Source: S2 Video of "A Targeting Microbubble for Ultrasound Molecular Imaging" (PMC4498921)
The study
The authors make gas-filled, lipid-shelled microbubbles carrying antibody F(ab')2 fragments against mouse E-selectin, an adhesion molecule of inflamed endothelium, and test them in dishes and in mice as an ultrasound contrast agent.

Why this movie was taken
It is the negative control for a matching wild-type movie (S1 Video). An anaesthetised adult male E-selectin knockout mouse received IL-1β into the scrotum about 2 h before its cremaster muscle was exteriorised for intravital microscopy. The microbubbles contain the fluorescent dye DiI; a dose of 1.5x10^7 was given as a rapid bolus through the tail vein at 12:58:35 on the printed clock. The shortened clip contains bright-field images (CCD camera) and dark fluorescence images (SIT camera), in which bubbles would appear bright. A vein runs from 6 to 1 o'clock and an artery from 9 to 3 o'clock. The clock reads 12:46:10 in the first frame and 13:09:42 in the last; the clip is edited, so time may jump. No scale bar is seen.

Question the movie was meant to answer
How do the E-selectin-targeted microbubbles behave in inflamed muscle vessels of an animal without E-selectin?

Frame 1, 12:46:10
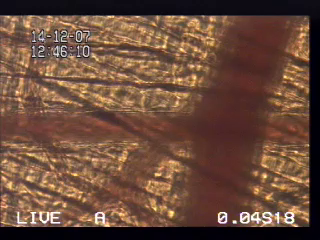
The mouse's cremaster, a thin sheet of striated muscle, is fed here by an artery that passes across a wider vein draining the tissue, with muscle fibres and finer vessels around them. Haemoglobin provides the vessel contrast: the broad vein absorbs strongly, while the narrower artery is paler and bordered by fine parallel lines that are probably its muscular wall. Lengthwise streaks in the arterial blood suit red cells in rapid flow, though one still cannot prove it, and both vessels are filled with blood.

In other work, IL-1β drives endothelial cells, through NF-κB, to make E-selectin within a few hours, mainly in venules, where it catches and slows passing leukocytes. This knockout's endothelium should still be inflamed and can display other adhesion molecules, such as P-selectin and ICAM-1, but offers the bubbles' F(ab')2 fragments no E-selectin to bind. The experiment therefore asks whether bubbles stick anyway, through their lipid shell, other receptors or slow flow.

The system is now at its pre-injection baseline, about 12 minutes before the bolus, so no bubbles are in the blood. Inflammation itself cannot be read from this frame, because individual leukocytes on the vein wall are not resolved.

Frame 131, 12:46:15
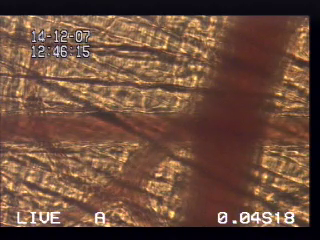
Blood is flowing through the muscle, and the large vessels hold steady over these five seconds. The artery's lengthwise streaks rearrange from moment to moment while its wall lines and the surrounding muscle fibres stay in place, which supports the earlier reading of red cells in rapid flow. The flickering passage of cells also marks out a network of capillaries along and between the muscle fibres on both sides of the artery, so the exchange vessels are perfused too. A shorter, wider, curved vessel runs from a meeting of small branches toward the artery just before the vein, with shifting streaks along its length. It could be a side branch of the artery or a small venule crossing it on the way to the vein, and this view cannot decide. The cells move too far between images for direction or speed to be read.

The artery keeps its width, so its smooth muscle shows no visible constriction or dilation. In the vein, the blood column is too dense to show flow or leukocytes at the wall. This matters for the control: bubbles should be able to reach this tissue, so a later lack of binding could not simply be blamed on flow that was already stopped at baseline.

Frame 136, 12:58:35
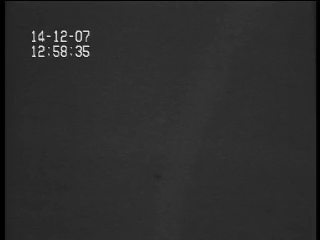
The microbubbles are entering the mouse's circulation around now, but none has visibly reached the cremaster. The clip has jumped about 12 minutes to fluorescence imaging at the second of the bolus, and no bright DiI spots or streaks appear. That fits the route: from the tail vein, bubbles must pass through the right heart, lungs and left heart before entering the muscle's artery, and only afterwards its vein. In mice this generally takes seconds.

The vein is just discernible as a band very slightly brighter than the tissue, while the artery cannot be made out. With no signal in the supplying artery, this faint glow is unlikely to mark arriving bubbles; it may be autofluorescence from the vessel or blood, or scattered light, though free dye cannot be excluded. The frame thus gives a fluorescence baseline. Its only speck, a barely visible speckle beside the vein near the crossing, has a counterpart at the same place in the view of the wild-type animal's movie, so it probably belongs to the camera and should not be mistaken later for a bound bubble. Blood flow is no longer visible, so perfusion at injection cannot be judged here.

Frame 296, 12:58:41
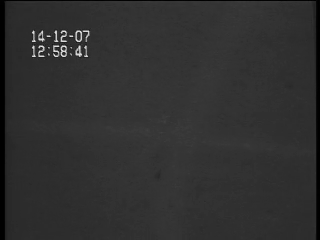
The first microbubbles have reached the cremaster through its artery, about five seconds after the bolus. At 12:58:40 a short bright streak appears in the artery toward 9 o'clock, and within a third of a second streaks follow on the far side of the vein toward 3 o'clock. Discrete streaks that advance along the vessel favour bubbles carried in fast arterial blood over evenly mixed free DiI, although free dye could add to the faint glow that now marks the whole artery. The order suggests flow from 9 to 3 o'clock and shows that the artery is still perfused. The delay fits passage from the tail vein through the heart and lungs.

By 12:58:41 those streaks have passed and only a dim line with short brighter stretches is left, so nothing has stayed on the arterial wall. The vein does not brighten, so bubbles have not detectably returned through it, and its endothelium has not yet been tested. The faint speckle near the crossing is unchanged from injection, so it is not evidence of binding.

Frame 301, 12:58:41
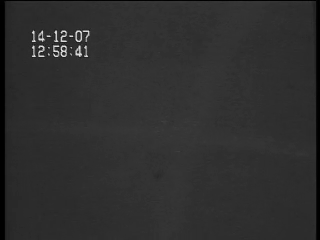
Labelled material is still passing through the cremaster's artery and has not visibly stayed there. Within the same clock second, the brighter stretches beside the vein crossing have faded, leaving a weaker, more even glow along the artery, patchy toward one end. Signal that changes this quickly favours bubbles carried past in the blood over bubbles held on the arterial wall. The changes are close to camera noise, so neither single bubbles nor flow direction can be followed, and a contribution from free DiI remains possible.

The vein shows no clear gain in signal, so bubbles have still not detectably returned through the capillaries to the venules, where E-selectin would matter most in a wild-type animal. The faint speckle near the crossing remains in about the same place; because it was there at injection, it is probably background. The knockout's venous endothelium therefore remains untested.

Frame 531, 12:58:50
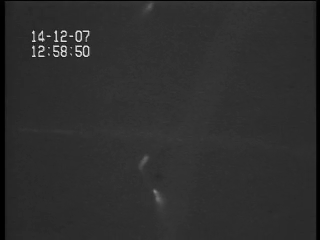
Microbubbles are now reaching the cremaster's smaller vessels, about 15 seconds after the bolus. Since 12:58:42, bright streaks and broad blurred patches have run repeatedly along the artery from 9 to 3 o'clock, some crossing its visible length within about two-thirds of a second or less. This confirms the direction of arterial flow and shows discrete bubbles passing at different depths, not evenly mixed free DiI.

Bright, short streaks now appear outside the artery: two lie along a curved path beside the lower vein, and a third is in another small vessel farther away, moving out of view toward 12 o'clock. One of those on the curved path arrived as a broad, ringed disc that drifted slowly beside the lower vein for about a second and then sharpened into a compact spot as it moved on, so it was a bubble coming into focus. The path leads toward the upper vein, so it is probably a draining venule. Short, intense streaks fit bubbles moving more slowly than those in the artery, spreading their DiI light over less distance per exposure.

No bright spot sits on the vein wall. The new streaks have only just appeared, so whether any bubble is attached remains open.

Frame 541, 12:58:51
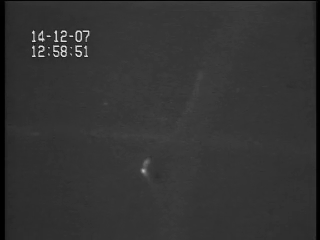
Microbubbles are draining from the muscle into the vein, and those that can be followed here are moving freely. In about half a second, the leading streak runs around the curved path, crosses the artery's line without turning into it, and continues along the upper vein. The path is therefore most likely a draining venule, and the vein's flow here is toward its upper end. The curved vessel seen in the same part of the muscle at baseline is probably this venule.

A close pair of bright spots follows the same route and has reached the bend. They stay compact and advance only short steps, while the leader lengthens and dims in the vein, as faster flow would spread its DiI light; depth or absorption by blood may add to the dimming. The bubble in the distant small vessel has also moved out of view.

None of these bubbles is caught by the wall, as expected without E-selectin, but a few passages cannot exclude rare or later binding. A faint speck away from the vein barely moves, though it cannot be identified.

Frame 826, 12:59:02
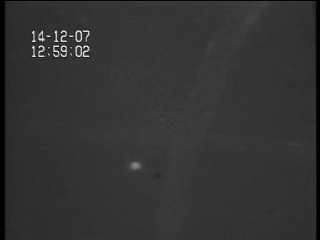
Microbubbles are passing through the whole local circuit, artery to small vessels to vein, and none visibly stays on the vein wall. Over these 11 seconds, the artery's streaks are brightest at the end toward its 3 o'clock side, and the vein's at the end toward 1 o'clock. The camera's lagging image probably leaves the tails, so arterial blood flows from 9 to 3 o'clock, while venous flow still runs toward the upper end.

Bubbles now also come up from the lower vein, besides entering from the side venule. The venule is fed from two sides: by the branch beside the lower vein and by a small vessel coming from the 9 o'clock side. Some bubbles travel along the venule's side of the upper vein, as laminar flow would favour. That should bring them close to inflamed endothelium, yet they move on.

The bright spot now beside the vein is in transit, not attached. Over the last second, a large bubble with a smaller one close ahead has come along the venule from the 9 o'clock side, slowing toward the bend, where the two images merge. The nearly still speck noted before is no longer visible, so lasting attachment there is unsupported. Broad, pale spots are probably bubbles out of focus.

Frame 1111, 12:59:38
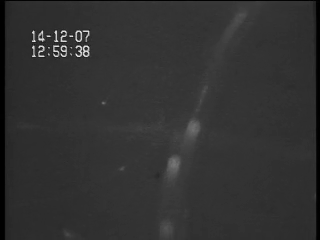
Microbubbles are still circulating through the inflamed muscle about a minute after the bolus, and none that can be followed has lodged in the vein. The bright bubble beside the vein entered it from the side venule and then travelled up its length in three to four seconds, roughly six times more slowly than a streak that overtook it. It kept near the side on which it had entered and broadened into a ringed disc. It was probably in slow flow near the vessel wall, close to the endothelium for seconds, yet it did not stop.

After the clip skips 25 seconds, several bubbles follow one another up the vein, each with a brighter leading end and a tail behind it, which supports flow toward 1 o'clock. A wide, ringed bubble in the lower vein sharpened into a compact one as it moved up, so such outlines reflect bubbles out of focus, not clumps. Arterial bubbles made longer, sharper streaks, brightest toward 3 o'clock, consistent with faster flow that way.

Small specks in the tissue, probably bubbles in capillaries and the side venule, do not keep a fixed place. The absence of capture fits the missing E-selectin, but brief or rare contacts could be missed in the skipped time. The artery's weak signal now cannot, by itself, show clearance.

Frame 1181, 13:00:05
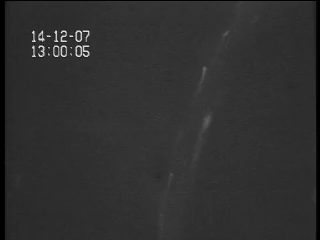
Microbubbles are still being carried up the vein 90 seconds after the bolus, and none has visibly been arrested on endothelium lacking E-selectin. The two broad bubbles that were in single file probably drew level within a second, as the rear one gained on the leader, and left together toward 1 o'clock. Such a speed difference fits bubbles on different streamlines. Both also sharpened from ringed discs into compact points, which strengthens the out-of-focus explanation over clumping.

A bubble in the tissue, probably in a capillary, crept only a short way in that second while the pair crossed much of the vein's visible length, so slow flow alone did not hold it there. Smeared arterial bubbles were still arriving at 12:59:40.

After a 25-second skip, thin streaks run near both margins of the vein. Their upper ends are brightest, which suggests near-wall bubbles moving rather than bound. The artery and tissue now show almost none, possibly through dilution or clearance by lung and liver, but arrival is patchy and one frame cannot establish a decline.

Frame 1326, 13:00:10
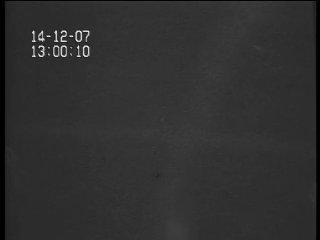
Microbubbles continue to run up the vein without being caught, and then the vessel seems to lose distinct bubbles. Over five continuous seconds, the near-wall bubbles of the last note and several followers move up the vein and leave toward 1 o'clock. This confirms that they were moving and argues against stable capture, since no compact spot is left on the visible wall.

The apparent lull at the end is a weaker test than it looks. From about 13:00:08 the vein's sharp streaks give way to a diffuse glow, somewhat brighter than before injection, while an arterial streak at 13:00:09 is thin and sharp. The plane of focus has therefore probably moved away from the nearer vessels, and bubbles in the vein may be blurred rather than absent. A broad, probably defocused bubble is now entering the lower vein. Blood also still carries label into the muscle, the arterial streak running from 9 toward 3 o'clock.

In muscle toward 9 o'clock, one bubble has been held in a fixed place for at least four seconds, from 13:00:05. It appeared as a pale ring, sharpened to a compact point at 13:00:08, and then broadened and faded. This fits a change of focus, so its fading does not show that it left. It is probably lodged in a small vessel, the first retention to last seconds.

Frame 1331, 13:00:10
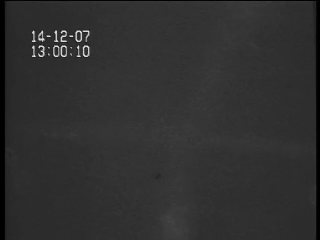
The vein's brief lull is ending as another labelled microbubble, or a small group, is carried up from its lower end. Within the same clock second, the broad, pale signal noted at the lower vein has moved a short way toward the crossing, its front advancing while its rear still trails to the edge of view. This supports the earlier reading of an arriving, probably defocused bubble rather than one held on the wall, and flow toward 1 o'clock continues.

Upstream in the artery, toward 9 o'clock, a faint short streak is newly visible. It may be another bubble arriving, but it is barely above camera noise.

The upper vein still has no compact bright spot on its wall. Over so short an interval this adds little to the evidence against capture: it shows bubbles still in transit, with no new sign of binding to endothelium lacking E-selectin.

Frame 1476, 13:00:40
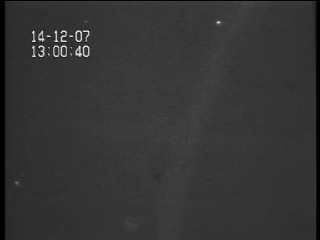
Some microbubbles are being held in the knockout's muscle, and one now sits beside the vein. A bright, compact spot at the 9 o'clock side of the upper vein, absent at 13:00:10, stays in place from 13:00:35 to 13:00:40. A second, toward 9 o'clock, lies at the site where a bubble was held at 13:00:05–13:00:09, so it is probably the same one, back in focus and retained for about half a minute. A broad, probably defocused one beside the lower vein also stays put. They have no tails, as expected of stationary DiI.

Flow has not stopped: another bubble passes very close to the spot beside the vein and is gone a second later, while others run through the side venule and up the vein, leaving its visible lumen clear of compact spots.

E-selectin cannot be holding these bubbles. Probable causes are lodging in narrow vessels, nonspecific shell adhesion, or attachment to leukocytes already stuck to the wall. The spot beside the vein could sit on the venous margin or in an adjoining small vessel. Five seconds does not establish firm adhesion there, but retention is rare, not absent.

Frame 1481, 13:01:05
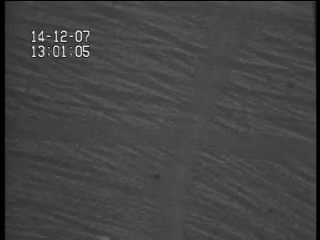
The bubble beside the upper vein has not become firmly attached: 25 seconds on, nothing remains at its place. Added light or a changed focus now brings out the parallel muscle fibres, but that spot stood so far above its surroundings at 13:00:40 that it should still show unless its fluorescence or focus had largely been lost. It may have slipped free and been washed on, or lost gas and broken up. The vein and artery keep their courses, so the tissue has not drifted enough to carry the site out of view.

The other two bubbles cannot be judged in the same way. The one toward 9 o'clock was weaker, and a trace barely above the fibre texture is left in its place as the clip resumes, so its loss cannot be claimed; the broad one beside the lower vein would be hard to tell from the fibres.

No distinct bubble is evident in either vessel, but neither clearance nor flow can be judged from one moment. A pale patch at the lower edge, away from the earlier spots, cannot be identified.

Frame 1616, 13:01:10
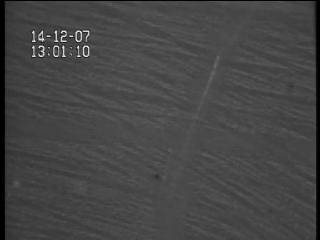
Blood is still carrying microbubbles up the cremaster vein about two and a half minutes after the bolus, and none of those in its visible lumen is held. At least five bubbles pass in five seconds, their streaks brightest at the leading end toward 1 o'clock, and the vein looks clear between them; another comes around the side venule and turns into the vein at 13:01:06. The latest streak is long and narrow, as a fast, in-focus bubble would leave.

DiI therefore remains detectable despite the added light, so the bubble once held beside the upper vein did leave or break up: its place stays empty throughout. The bubble toward 9 o'clock, by contrast, is still there. A dimmer spot is visible at its site from 13:01:05 onward and does not move, so it has probably been held for more than a minute, since 13:00:05. It lies in muscle away from both large vessels, most likely lodged in a capillary or stuck nonspecifically.

The pale patch at the lower edge sharpened, slid toward the vein and was gone within about a second, so it was probably a passing bubble. A tiny new mark at the lower vein's margin cannot yet be called moving or attached. The artery shows no distinct bubble, though its dim signal could be hidden.

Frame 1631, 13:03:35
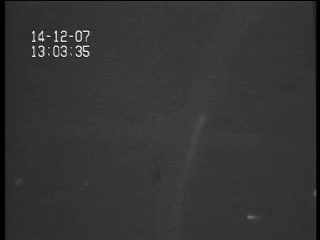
Microbubbles still circulate through the inflamed cremaster five minutes after the bolus, and the vein still does not visibly hold them. The long streak from the last note ran out toward 1 o'clock, and after a skip of over two minutes, another bubble travels from the lower vein to near the crossing within one clock second. The tiny mark at the vein's margin vanished almost at once, so it was not lasting attachment.

In muscle on the 3 o'clock side, a bright bubble creeps toward the vein with its tail behind it, probably carried through a capillary or small venule. Another at the edge of view does not move in this brief interval.

One bubble has probably been retained much longer: the spot far toward 9 o'clock lies within its own width of where one was held at 13:00:05, 13:00:35 and 13:01:10. It is most likely the same bubble or its labelled shell, lodged or adhering without E-selectin, although replacement during the skips is possible. Fixed autofluorescence is unlikely, because nothing was there for the first minute. Fewer bubbles are visible than in the first minutes, which would fit clearance, though arrival is patchy.

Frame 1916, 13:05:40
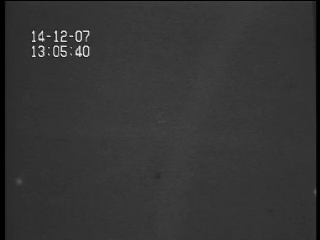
Few microbubbles now pass through the knockout's cremaster seven minutes after the bolus, but blood still carries some, and the visible vein holds none. Within about three seconds the bubble creeping in from the 3 o'clock side reached the vein, dimmed as it crossed its line, reappeared on the far side and ran around the side venule toward the upper vein. Its capillary therefore probably passes behind the vein and drains through that venule. A second bubble followed the venule at 13:03:38–13:03:39, and arterial streaks ran toward 3 o'clock at 13:03:39–13:03:40, when another bubble appeared in muscle at the 3 o'clock edge.

After a two-minute skip the vessels are quiet except at 13:05:37, when a faint streak crosses the artery from 9 to 3 o'clock, and a faint, diffuse signal runs up the vein about half a second later and leaves. Both vessels are thus still flowing, and the small number of bubbles fits clearance, probably by lung, liver and spleen plus gas loss.

Two spots far from the vein keep their places across the skip: one toward 9 o'clock, near the same place since 13:00:05, and one at the 3 o'clock edge. They are probably bubbles lodged in capillaries or stuck nonspecifically; label left by a collapsed bubble is also possible. A smaller spot nearby lasted a few seconds, then left or faded. Retention without E-selectin therefore seems rare but can last minutes.

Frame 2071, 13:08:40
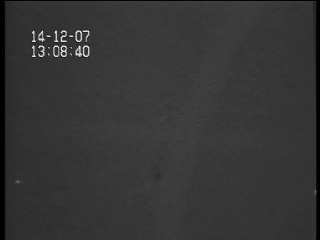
Ten minutes after the bolus, hardly any microbubbles are passing through the knockout's muscle, and the visible vein still holds none. After a three-minute skip, one bubble appears in the vein just below the crossing at 13:08:39. It lies at the margin toward 3 o'clock, is carried along that side within a fraction of a second, and is gone, so even a bubble close to the wall was not caught. Otherwise no distinct bubble shows in vein or artery over about five seconds. The passing bubble shows that venous blood still moves, so the second quiet sample favours clearance over stopped perfusion.

The two spots far from the vein remain in place, toward 9 o'clock and at the 3 o'clock edge, so both have probably been held for at least three minutes, the first perhaps for more than eight. The 9 o'clock spot is now smaller and sharper, which may reflect focus or a bubble losing gas; a collapsed shell could also keep its DiI. Their persistence shows that label can still be detected, making the vein's emptiness more convincing: lasting retention occurs without E-selectin, but only rarely.

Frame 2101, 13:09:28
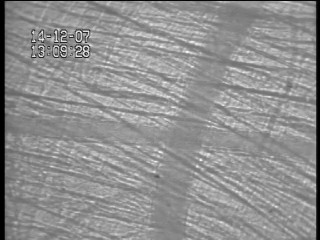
The cremaster's vein and artery are still open and filled with blood about 11 minutes after the bolus, now seen again by bright-field absorption. The vein remains a broad dark column crossed by muscle fibres, and the artery keeps its course without obvious local narrowing. A gross collapse or constriction of these vessels is therefore unlikely to explain the few bubbles at 13:08:40, which leaves clearance more plausible. Over this one second, faint changes inside the large vessels are no larger than camera noise, so flow in them cannot be read here, although a bubble was still carried up the vein 50 seconds ago.

The two persistent DiI spots map to muscle away from both large vessels, which fits bubbles or collapsed shells held in capillaries or other small vessels too fine to resolve here. DiI itself cannot be read in this view. A compact dark speck beside the lower vein could be taken for gas, but the same speck lies at the same place in the view of the wild-type animal's movie. It belongs to the optics and is neither a bubble nor a cell.

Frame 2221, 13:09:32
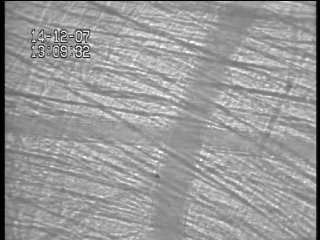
Blood is still moving through the muscle's exchange vessels 11 minutes after the bolus. In a curved capillary on the 3 o'clock side, above the artery, dark and pale stretches of the red-cell column shift steadily toward the vein throughout these four seconds. The retained bubbles and the near-absence of new ones therefore cannot be put down to a general arrest of flow, and clearance from the circulation remains the better explanation. A second fine vessel on that side, along the route by which a bubble crept toward the vein at 13:03:35, also flickers, probably with passing cells, though its direction cannot be read.

The large vessels show no clear change: the vein stays a broad, filled blood column, the artery keeps its width, and the muscle fibres hold their places. The resistance vessel is not visibly constricting or dilating, and the muscle is not contracting, as expected in an anaesthetised mouse. Flow inside the artery and vein cannot be read here. Since DiI cannot be read either, this interval adds no direct evidence about microbubble binding.

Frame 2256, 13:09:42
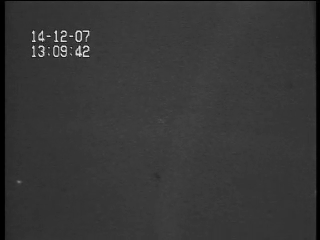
Eleven minutes after the bolus, the knockout's visible vein still holds no distinct microbubble, while one labelled remnant or bubble persists in the muscle. As the transmitted light fades, the compact DiI spot toward 9 o'clock emerges while the muscle fibres are still visible, confirming that it lies away from both large vessels. It has kept its place for at least four minutes, and probably for more than nine, so it is most likely lodged or stuck nonspecifically. The spot at the 3 o'clock edge is now barely detectable, through focus, bleaching or loss of label.

The vein shows only a faint, diffuse glow like that at injection, which suggests background rather than bound bubbles. The dim speckle near the crossing is the one seen at injection and probably belongs to the camera.

Bubbles reached this vein and passed through, with lasting retention rare and away from it. In the matching wild-type movie, by contrast, about a dozen bright spots stay along the inflamed vein to the end. The difference fits capture requiring E-selectin, although one animal of each kind cannot prove it.

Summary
The mouse's cremaster is supplied by an artery and drained by a broad vein, with perfused capillaries between them at baseline (12:46:10–12:46:15). In a wild-type mouse, IL-1β would induce E-selectin, mainly on venular endothelium; here that target is missing. After the 12:58:35 bolus, the first DiI streak reached the artery at 12:58:40, running from 9 to 3 o'clock. Microbubbles appeared in smaller vessels at 12:58:50, and by 12:58:51 one had run through a side venule into the vein. Over the following minutes bubbles travelled up the vein toward 1 o'clock, some slowly and apparently near its wall, and left. Three were held at 13:00:35–13:00:40: one beside the upper vein was gone by 13:01:05, a broad one beside the lower vein could no longer be followed, and one in muscle toward 9 o'clock stayed. Bubbles still passed at 13:03:35–13:03:40, a faint signal crossed artery and vein at 13:05:37, and a single bubble ran up the vein at 13:08:39, a decline that probably reflects clearance. Red cells were still moving in a capillary at 13:09:28–13:09:32. At 13:09:42 the vein held no distinct bubble, while the spot toward 9 o'clock persisted.

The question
Without E-selectin, the targeted microbubbles reach the inflamed muscle, pass through its vein and show no lasting accumulation there. Transit is clear at 12:58:51, 12:59:02–12:59:07, 13:00:05–13:00:08 and 13:03:35, and still detectable at 13:05:37 and 13:08:39; no spot stays on the vein at 13:05:40, 13:08:40 or 13:09:42. In the matching wild-type movie, a first spot stays put in or beside the vein within about half a minute of the bolus, and about a dozen or more are held along the vein from one minute until the end, 11 minutes after the bolus. The contrast supports capture through E-selectin. Rare retention does occur without it, briefly beside the vein and for minutes in muscle. The answer is clear for these two vessels, but it rests on one animal of each kind: the clips skip time, focus changes, brief contacts could be missed, and inflammation is not shown directly.

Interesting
1. One labelled spot in muscle stayed at nearly the same place from 13:00:05 to 13:09:42, across several skips. A bubble may have lodged in a capillary, later losing gas or leaving a DiI-labelled shell; its changes in sharpness largely follow focus. Persistence is fairly certain, its cause is not. Combined ultrasound or bright-field and DiI imaging, with an endothelial label, would test this.

2. The bubble beside the vein at 13:00:35–13:00:40 stopped while another passed close by, then was gone at 13:01:05. It may have attached weakly to a leukocyte or other receptor, or jammed in a small vessel. I am confident of the pause and the loss only. Labelled leukocytes, control-antibody bubbles and P-selectin blockade could separate these.

3. A bubble that entered from the side venule at 12:59:03 kept to that side of the vein and moved up it about six times more slowly than one that overtook it, without stopping. Near-wall flow could thus bring bubbles to the endothelium for seconds, and what the knockout lacks may be the capture step rather than contact; confidence is moderate. High-speed tracking at several depths, with mapped wild-type binding, would test it.

